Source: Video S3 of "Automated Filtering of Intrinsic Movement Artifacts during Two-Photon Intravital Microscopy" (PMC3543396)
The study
The authors image nervous tissue of living, isoflurane-anaesthetised mice by two-photon microscopy and test an ImageJ macro meant to remove frames spoiled by body movements such as breathing and heartbeat.

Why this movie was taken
It compares ways of scoring frames in one recording of the sciatic nerve of a Thy1-eCFP x CX3CR1-eGFP mouse. Blue: Thy1-eCFP (axons). Green: CX3CR1-eGFP (the paper does not name the green cells in nerve). Red: Texas Red-dextran injected into the blood to label vessels. Left: original data. Middle: frames scored for dissimilarity against one chosen reference frame. Right: automatic reference frame generation (RFG), each frame scored against an average of its neighbouring frames. In both processed panels a 3-neighbors filter, which drops the most dissimilar frame of each small group, is applied twice. Blood vessels serve as the reference channel. Frame interval, scale and whether this nerve was injured are not stated for this movie; acquisition in the study was 2.5 to 15 frames per second.

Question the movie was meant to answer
How do image distortion and displacement over time compare between the original recording and the two processed versions?

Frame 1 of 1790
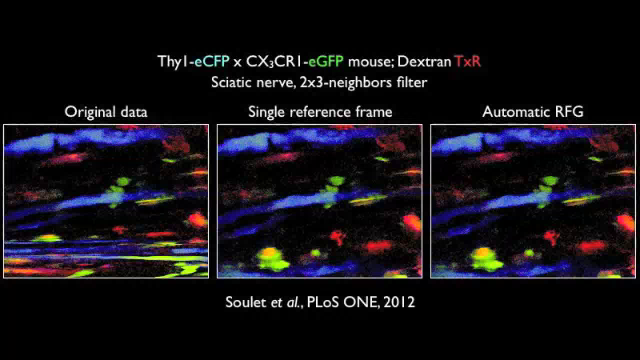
The sciatic nerve carries bundles of long axons through the leg, and in this living mouse a Thy1-eCFP-labelled set runs roughly parallel across the field. The dark spaces between them probably hold unlabelled axons, myelin and Schwann cells. Among the axons sit CX3CR1-eGFP cells, probably macrophages or monocyte-derived cells: a rounded cluster lies against the central axon, and thinner profiles lie along the nerve's axis. Texas Red-dextran marks plasma, so its short, separate patches are probably vessels crossing the optical section. Where dextran overlaps eGFP, a cell may be touching a vessel or have taken up tracer, though spectral overlap could look the same.

Breathing and arterial pulsation also move the nerve, and the experiment asks how well frame selection removes that motion. The original has probably caught such a movement partway through its line-by-line scan: the upper axons keep their shape, while axons, cells and vessels in the lower third are drawn into flat streaks. Both filtered panels show the same region with compact cells and patches, so the streaks are not real fibres. One frame cannot identify breath or heartbeat as the cause. The gap in the upper axon persists in all three panels, but cannot by itself establish injury.

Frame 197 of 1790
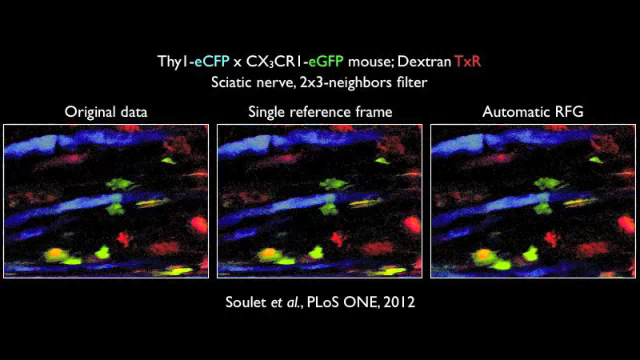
The CX3CR1-eGFP cells are changing shape while the axons around them hold still, but the nerve also moves in depth, so not every change is cell-driven. In the automatic RFG panel, the rounded cell above the central axon does not simply spread: it dims and breaks into faint pieces, and a flatter, irregular patch then appears in its place. While it dims, a dextran patch below the upper axon and an eGFP patch along the central axon brighten, and both fade again as the flat patch appears. Such opposite, reversible changes fit tissue tilting or shifting through the optical plane. The eGFP patch below the axon instead broadens throughout, and near the lower edge one cell separates from its dextran-overlapped neighbour while the small cell beside them enlarges, so actin-driven reshaping by macrophage-like cells is more probable there. The overlapped signal stays with its rounded cell, which fits tracer uptake without proving it.

Body movement acts much faster, intermittently stretching or squeezing the whole tissue within a scan and then letting it return. The single-reference panel passes many of these bursts, including whole-field jerks; the RFG panel stays coherent. A neighbouring-frame average probably tolerates gradual change better than a fixed reference.

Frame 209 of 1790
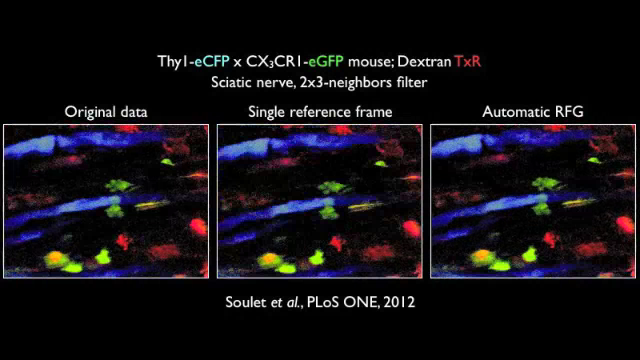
The nerve is jerked sideways, across its axons, and springs back to where it was, most likely by a breath. In the disturbed scans, seen in the original and twice in the single-reference panel, the central axon and lower cells are squeezed toward the top, and chevron-shaped cells and vessels mark where the tissue reversed direction. A vessel is then drawn out as the nerve recoils along with the scan, and the lower cells appear again in nearly normal shape. Undistorted scans between these bursts favour breathing over the mouse's much faster heartbeat, though the frame timing is unknown.

By the end, axons, CX3CR1-eGFP cells and dextran patches have regained their arrangement in all three panels, so the displacement is reversible and no cell has clearly crawled. The RFG panel excludes the large jerks here but briefly passes compressed lower edges.

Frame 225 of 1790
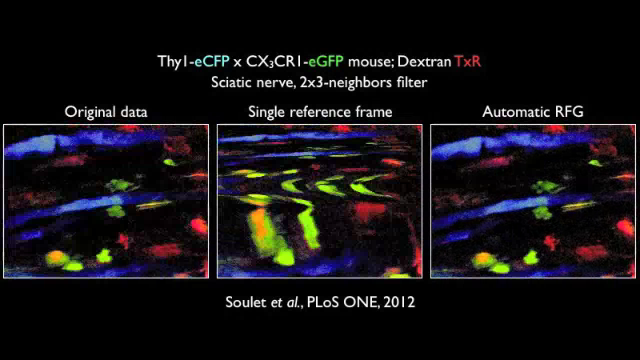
The nerve makes repeated, nearly stereotyped excursions and recovers each time, as expected if a rhythmic body movement, probably breathing, tugs an elastic tissue. In the disturbed scans, the axons and then the dextran-overlapped eGFP cell are compressed as tissue sweeps against the scan. That cell reappears beyond the chevrons, then stretches into a column as recoil slows to near scan speed; one cell is thus drawn repeatedly. The chevrons between its passes probably include eGFP cells pulled in from beyond the lower edge, rather than only the resting lower cells, as I implied earlier. Their bend also suggests sliding along the axons.

Between jerks, axons, vessels and cells regain their positions, with no clear crawling. The single-reference panel retains three large distortions among the scans compared here, against one in the original; RFG retains none. Fixed-reference scoring therefore failed to reject this motion, although the filtered panels may not be time-matched to the original.

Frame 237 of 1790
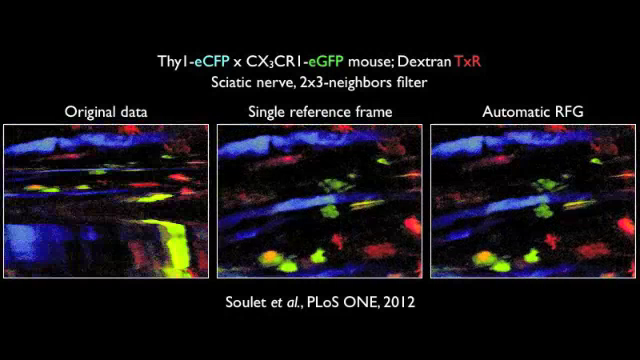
The nerve swings far enough to carry tissue from beyond the lower edge into view, and it does so twice in almost the same way, with a normal, resting scan between. In the original, the upper axon is scanned before the jerk. The resting lower cells then pass as thin slivers, followed by a CX3CR1-eGFP cell absent at rest, probably from beyond the lower edge. As the nerve recoils along with the scan, what is probably this same cell is drawn into a long column, and an eCFP axon becomes a broad block. This supports my earlier guess that off-field cells are pulled in. The recurrence strengthens a rhythmic driver, probably breathing.

No cell clearly crawls: axons, cells and vessels hold their arrangement in both filtered panels. Fixed-reference scoring succeeds here, so its failure is intermittent rather than general, as I implied. RFG briefly passes a small shift of the upper axon while the lower cells stay put, so it reduces motion without abolishing it.

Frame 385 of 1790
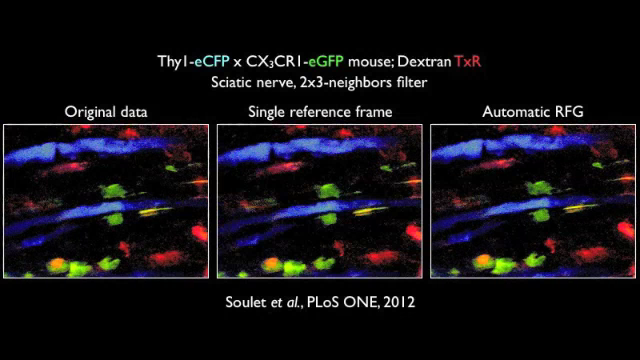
The CX3CR1-eGFP cells are remodelling their outlines while staying at their posts, a slow change that persists through the fast jerks. The cell above the central axon goes from a ragged patch to a broader, more compact and brighter body, and the small eGFP spot beside it fades. Near the lower edge, the middle cell widens irregularly, and its neighbour changes from an upright, knobbed form to a lower, notched one. All three panels agree, and nearby axons and dextran patches hold position, so macrophage-like cells are probably extending and retracting actin-driven processes. Two small eGFP bodies also emerge at the lower edge beside the dextran-overlapped cell. The tissue as a whole is creeping toward that edge, which should carry cells out, so these have probably moved in actively or risen into the plane.

The nerve keeps jerking and recovering. The original catches several whole-field jerks, and the single-reference panel passes some of them along with compressed lower edges and late recoil. RFG is steadier and keeps the gradual cell changes readable, but it too lets through one recoil, in which the upper axon is carried almost out of view and the vessel below it is stretched.

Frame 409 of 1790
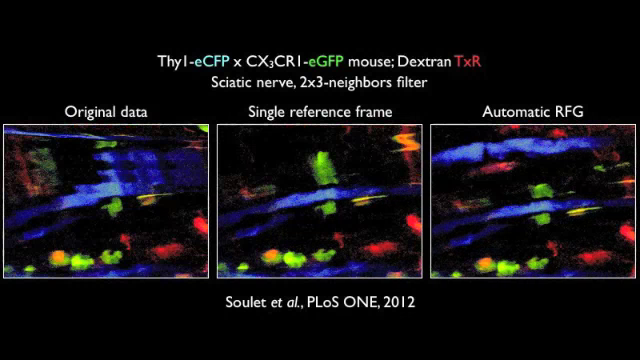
The nerve is jerked at least twice more and settles each time, and its recoil now shows motion along the axons as well as across them. In one scan of the original, the central axon, its flanking cells and the lower cells flatten in turn, chevron-shaped vessels mark the reversal, and an eCFP axon spreads into a block. Another scan catches only the onset of a jerk, at the lower edge. The current one catches the recovery: the central axon is held as a tall, step-edged block, then the tissue below is scanned almost normally. The steps, and a zigzagging vessel in the single-reference panel, suggest the nerve shakes lengthwise as it settles, probably from elastic ringing or an added pulse.

The CX3CR1-eGFP cells show no clear crawling or remodelling. The single-reference panel passes both jerk onsets and recoils, drawing the cell above the central axon into a column. RFG passes only a slight upper-axon shift, probably late settling.

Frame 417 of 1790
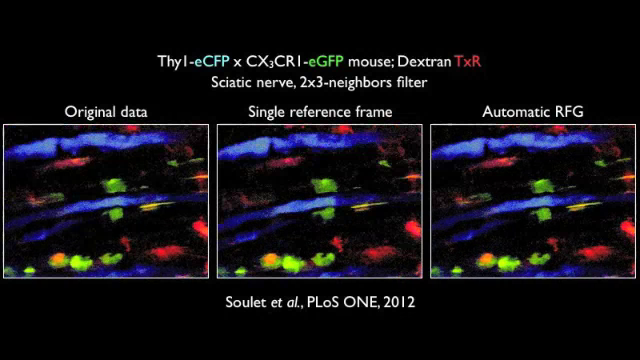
The nerve recoils from another jerk and settles with its cells and axons back in place, again as expected of elastic tissue pulled rhythmically, probably by breathing. In the original, two recoil scans flank a resting one. In the second, the CX3CR1-eGFP cell above the central axon is stretched and ragged and the axon forms a shorter wedge, so this scan probably began slightly later in the recovery. The single-reference panel shows what look like still later phases: the cell is drawn out while the axon below is nearly normal, then only the upper axon is shifted along its length. That last shift, with lower tissue at rest, supports lengthwise settling.

The CX3CR1-eGFP cells regain the same outlines, including the notched lower cell, so neither crawling nor remodelling is evident. RFG passes no large distortion here, whereas fixed-reference scoring passes several recoils before a near-resting scan.

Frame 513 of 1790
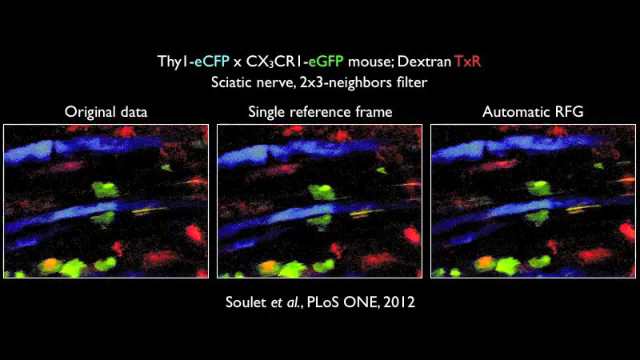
The CX3CR1-eGFP cells slowly rearrange while holding their posts on the axons, as tissue macrophages often do when surveying their surroundings. The cell above the central axon develops a bright upper cap that persists in all three panels. Its partner below the axon fills out from a notched form into a triangle, and the notched cell near the lower edge becomes a smoother bean. These changes persist in near-resting scans, so jerks alone cannot explain them. Actin-driven reshaping is probable, although a thicker part of a cell drifting into the optical plane could also create the cap.

The nerve also moves in a gentler way, sliding along its axons and slightly across them with little internal distortion. The original ends with axons, cells and vessels displaced together, and RFG much less so. The single-reference panel passes a similar slide, then partly returns. The dextran patch below the upper axon dims in displaced scans, so the nerve probably tilts or shifts in depth too. The lower middle cell's apparent enlargement may therefore be partly movement.

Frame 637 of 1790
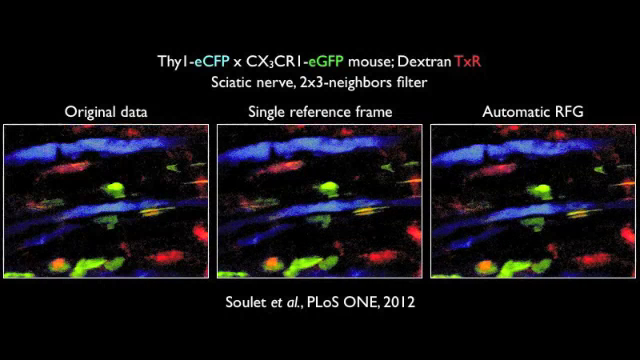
One CX3CR1-eGFP cell, the middle one near the lower edge, is extending an arm along the nerve toward its bean-shaped neighbour. Its compact body first leans that way, then lengthens into a bent limb whose tip nearly meets or overlaps the neighbour. The growth is progressive, points in one direction and appears in all three panels while the cells and axons around it hold position, so actin-driven protrusion by a macrophage-like cell is now the likelier reading, more than the movement I suggested earlier. What draws the arm is unknown. On the other side of the dextran-overlapped cell, two small eGFP bodies at the lower edge also lengthen along the nerve and merge into one strip, so either two cells meet or one cell lies partly out of plane.

The cell above the central axon shrinks toward its bright cap, and its partner below dims and thins. These changes are less certain, because the labelled part of the central axon lengthens, the upper axon brightens beyond its gap and a small dextran patch fades, all pointing to slow drift in depth.

Jerks twice compress the lower cells in the single-reference panel, once bringing an axon and cells from beyond the edge into view. RFG shows only a small lengthwise slide that reverses.

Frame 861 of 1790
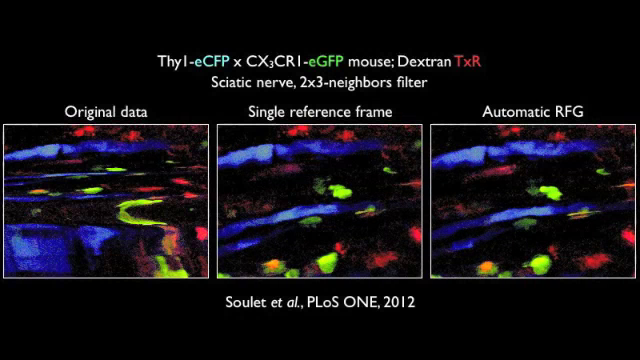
At least one CX3CR1-eGFP cell now appears to crawl. The middle cell near the lower edge joins its bean-shaped neighbour through the extended arm. Its bulk then shifts along that arm, and the bridge thins to a thread and then a short tail, leaving a bright, rounded body where the neighbour had been while the axon gap and adjacent vessels hold place. A small eGFP body stays behind at the lower edge, near where the cell set out; it may be a fragment shed by the retracting rear or a second cell that was overlapped before. Protrusion, forward flow and rear retraction fit actin-myosin-driven migration by a macrophage-like cell. The dim neighbour is no longer separate, so it may be hidden beneath or have left the plane; fusion or engulfment cannot be inferred.

Above the central axon, the bright cap moves the same way along the nerve, leaving a dim patch behind. This makes active movement likelier than the depth drift I favoured earlier, although two overlapping cells may be separating. The partner below shrinks, and some of that may still be drift.

Jerks repeatedly distort the original. RFG excludes the large ones, and the single-reference panel passes only compression near its lower edge, so the migration stays readable.

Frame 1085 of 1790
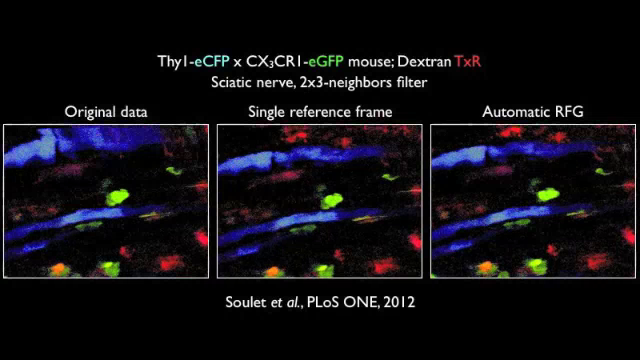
The CX3CR1-eGFP cells pause and compact rather than continuing to crawl. Above the central axon, the lobed bright cell draws into a smooth, rounded body with little further travel, while the dim patch behind it shrinks and a dark gap opens between them. A retracting tail or a second cell leaving the plane could both explain this. The partner below flattens into a thin strip along the axon.

The middle cell near the lower edge also stops advancing and shrinks, resolving into a bright cap over a dimmer base. That base persists when recoil stretches the cell, so it may be the neighbour I could no longer separate, or just a thinner part. Nearby axons and vessels stay in place, favouring cortical tension and retraction, though drift in depth could still dim these cells.

The original alternates jerks and recoils with near-resting scans, ending with only the upper axon stretched in late recovery. Fixed-reference scoring excludes nearly all of this and now performs about as well as RFG, which itself lets through one strong recoil that removes the upper axon and stretches the bright cell. The fixed reference may work here because the slowly creeping tissue now resembles it most closely.

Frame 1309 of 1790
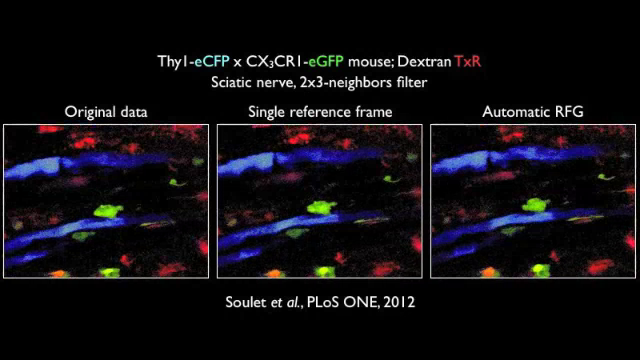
The CX3CR1-eGFP cell above the central axon reverses course. After its pause, it pushes out a dimmer lobe beside the axon, on the side it came from; that lobe fills and brightens while the former leading body shrinks to a knob and is drawn in. The cell then flattens, with a ragged outline. The sequence appears in all three panels as its bulk moves back relative to the axon gap, so passive recoil cannot explain it. Actin-driven protrusion at a new front with actin-myosin retraction of the old one is probable, fitting local surveillance better than sustained travel. The dim patch fades without visibly rejoining it, leaving its identity open.

The middle lower cell keeps its bright cap over a dimmer base. The original and single-reference panels end with the tissue slid toward the lower edge and a dextran patch dimmed, whereas RFG stays near rest; the cell below the axon thickens mainly in the slid panels, so that change is probably movement. Both filters exclude the compressive jerks, but the single-reference panel passes occasional recoils, two of which carry the upper axon out of view.

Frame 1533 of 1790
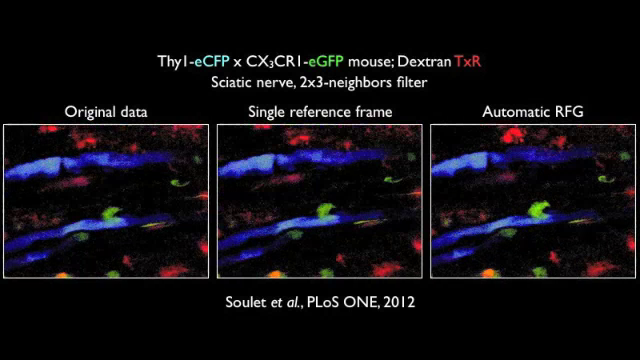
The CX3CR1-eGFP cell above the central axon stays in place but repolarises, drawing in its spread-out sides and rearing up from the axon. Its flattened body first rounds up, keeping a small knob on the far side. It then narrows to a foot that overlaps the eCFP axon, while the knob becomes a hooked process pointing away. The hook develops progressively in near-resting scans of all three panels, so actin-driven protrusion with cortical contraction is likelier than recoil. The foot may grip or simply overlie the axon; one plane cannot tell.

The middle lower cell loses its bright cap but keeps the dimmer base, which supports two overlapping cells, one now out of plane, although a single cell could also have thinned. The partner below the axon compacts to an oval. Steady axons argue against large drift in depth.

Strong recoils repeatedly carry the upper axon out of the original's view. The single-reference panel now fails often: it passes whole-field jerks, with flattened axons, chevron-shaped cells and columns, as well as milder recoils. The tissue has crept steadily toward the lower edge and has probably left its fixed reference behind. RFG passes only small slides and ends with an upper vessel patch enlarged, probably by residual movement.

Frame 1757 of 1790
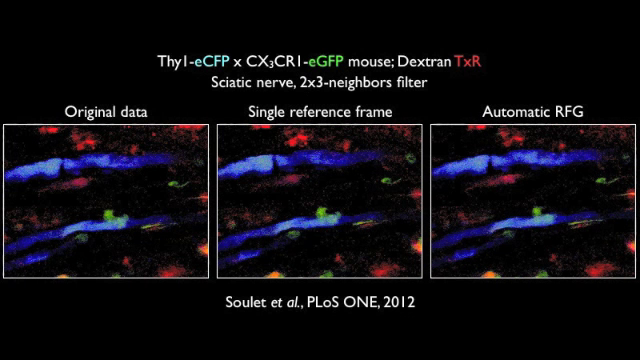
The CX3CR1-eGFP cell above the central axon abandons its hooked process and spreads back along the axon. The hook shortens first, leaving a compact knob. A dimmer lobe then extends from the foot on the far side, overlapping the eCFP axon. This order appears in near-resting scans of all three panels, so retraction of one process and actin-driven extension of another is likelier than recoil. The hook was therefore a brief probe, not the start of travel, which fits local surveillance by a macrophage-like cell. The partner below stays oval, and the lower cells' final slip toward the edge is a small shared tissue slide.

The nerve still jerks and recovers elastically: the original catches repeated jerks, one sweeping in a bright cell probably from beyond the edge, and recoils. The single-reference panel again passes many of them, both whole-field jerks and late recoils that remove the upper axon. RFG excludes these but follows the slow slide, as neighbour averaging should. The original and single-reference panels stop advancing shortly before the end of this interval, so only RFG still reports movement then.

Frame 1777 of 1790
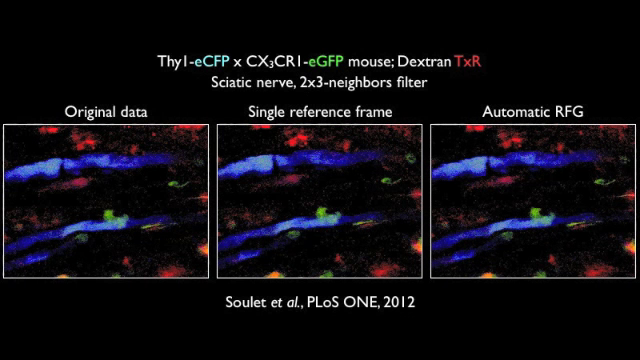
The CX3CR1-eGFP cell above the central axon keeps the posture it had just taken: an upright knob on a foot that overlaps the eCFP axon, with a dimmer lobe on the far side. In the RFG panel the knob looks broader and then narrower, and the lobe's tip sharpens, but this is no more than scan-to-scan variation. The lobe's persistence supports a genuine extension rather than recoil, though not renewed travel. The partner below stays oval.

Only the RFG panel is informative here. The original and single-reference panels seem to be holding one scan, down to the background speckle, so their stillness does not mean the nerve has stopped moving. In RFG, axons, cells and vessels still shift together slightly and return, and the dextran patch below the upper axon dims and recovers. Small residual sliding, perhaps with a slight change in depth, probably continues, while no large jerk passes the filter.

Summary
The sciatic nerve behaves as elastic tissue, repeatedly jerked and released, probably by breathing, while CX3CR1-eGFP cells, probably macrophages, reshape slowly among stable eCFP axons. Times are movie frames because the frame interval is unknown. Jerks squeeze or stretch axons, cells and vessels within single scans (such as 1, 211, 232 and 400), shift tissue by more than half the field's height, sweep in tissue from beyond the field, and each time the arrangement recovers. A separate slow slide does not recover: in all three panels the tissue creeps toward the lower edge from early in the movie, by about one sixth of the field's height in all, until the lower cells have nearly left view. The nerve also shifts in depth, so some brightening and fading is movement.

The eGFP cells mostly stay near their posts. The middle lower cell extends an arm (513–637), and its bulk appears to follow to its neighbour's place (by 861), leaving a small body behind. The cell above the central axon shifts along the nerve, rounds up by 1085, reverses by 1309, raises a hooked process by 1533, then withdraws it and spreads along the axon by 1757. Actin-driven surveillance is probable, although single-plane imaging limits this reading.

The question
The ranking is clear. Among sampled scans, severe distortion, meaning poor resemblance to the typical view at that time, affects about a third in the original, a sixth in the single-reference panel and one in a hundred in automatic RFG. The single-reference panel's failures cluster: it passes about as many as the original before frame 300 and after 1300, but only about 3% between 450 and 1300. A fixed reference probably works while the creeping tissue still resembles it and fails once the tissue differs, whereas a neighbouring-frame average follows the creep. RFG is not perfect: it passes recoils around 256 and 952, brief lower-edge compression around 199–205 and small slides. Neither filter removes the slow slide, as expected when frames are selected rather than realigned. The panels are not exactly time-matched: RFG comes to run about 60 movie frames behind the original, which freezes after 1723; the single-reference panel freezes after 1741.

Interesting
First, neighbouring CX3CR1-eGFP cells behave differently: one appears to crawl and stop, another reverses and probes, while a dextran-overlapped cell holds its post. This could reflect distinct resident and recruited populations, or different states of one; resident nerve macrophages carry more CX3CR1 than blood-derived ones [PMC11611839], but both could be labelled. I am fairly sure of the shape changes, less of migration or identity. Timed z-stacks, macrophage markers and bone-marrow chimeras would test this.

Second, the dextran signal stays with one rounded lower eGFP cell from frame 1 until it reaches the edge. It may have taken up leaked tracer, as vessel-associated macrophages of nerve are reported to recapture molecules that cross the blood-nerve barrier [PMC8367905], or it may lie against a vessel. My confidence is moderate to low. Dye-free and single-colour controls, z-stacks and endosomal staining would separate uptake, contact and spectral overlap.

Third, a narrow gap in the upper eCFP axon persists from frame 1 to 1777 and moves with the axon. It could be a node of Ranvier, a constriction, a break or the axon leaving the plane. I am sure it persists, unsure what it is. A z-stack with Caspr and sodium-channel staining would tell.

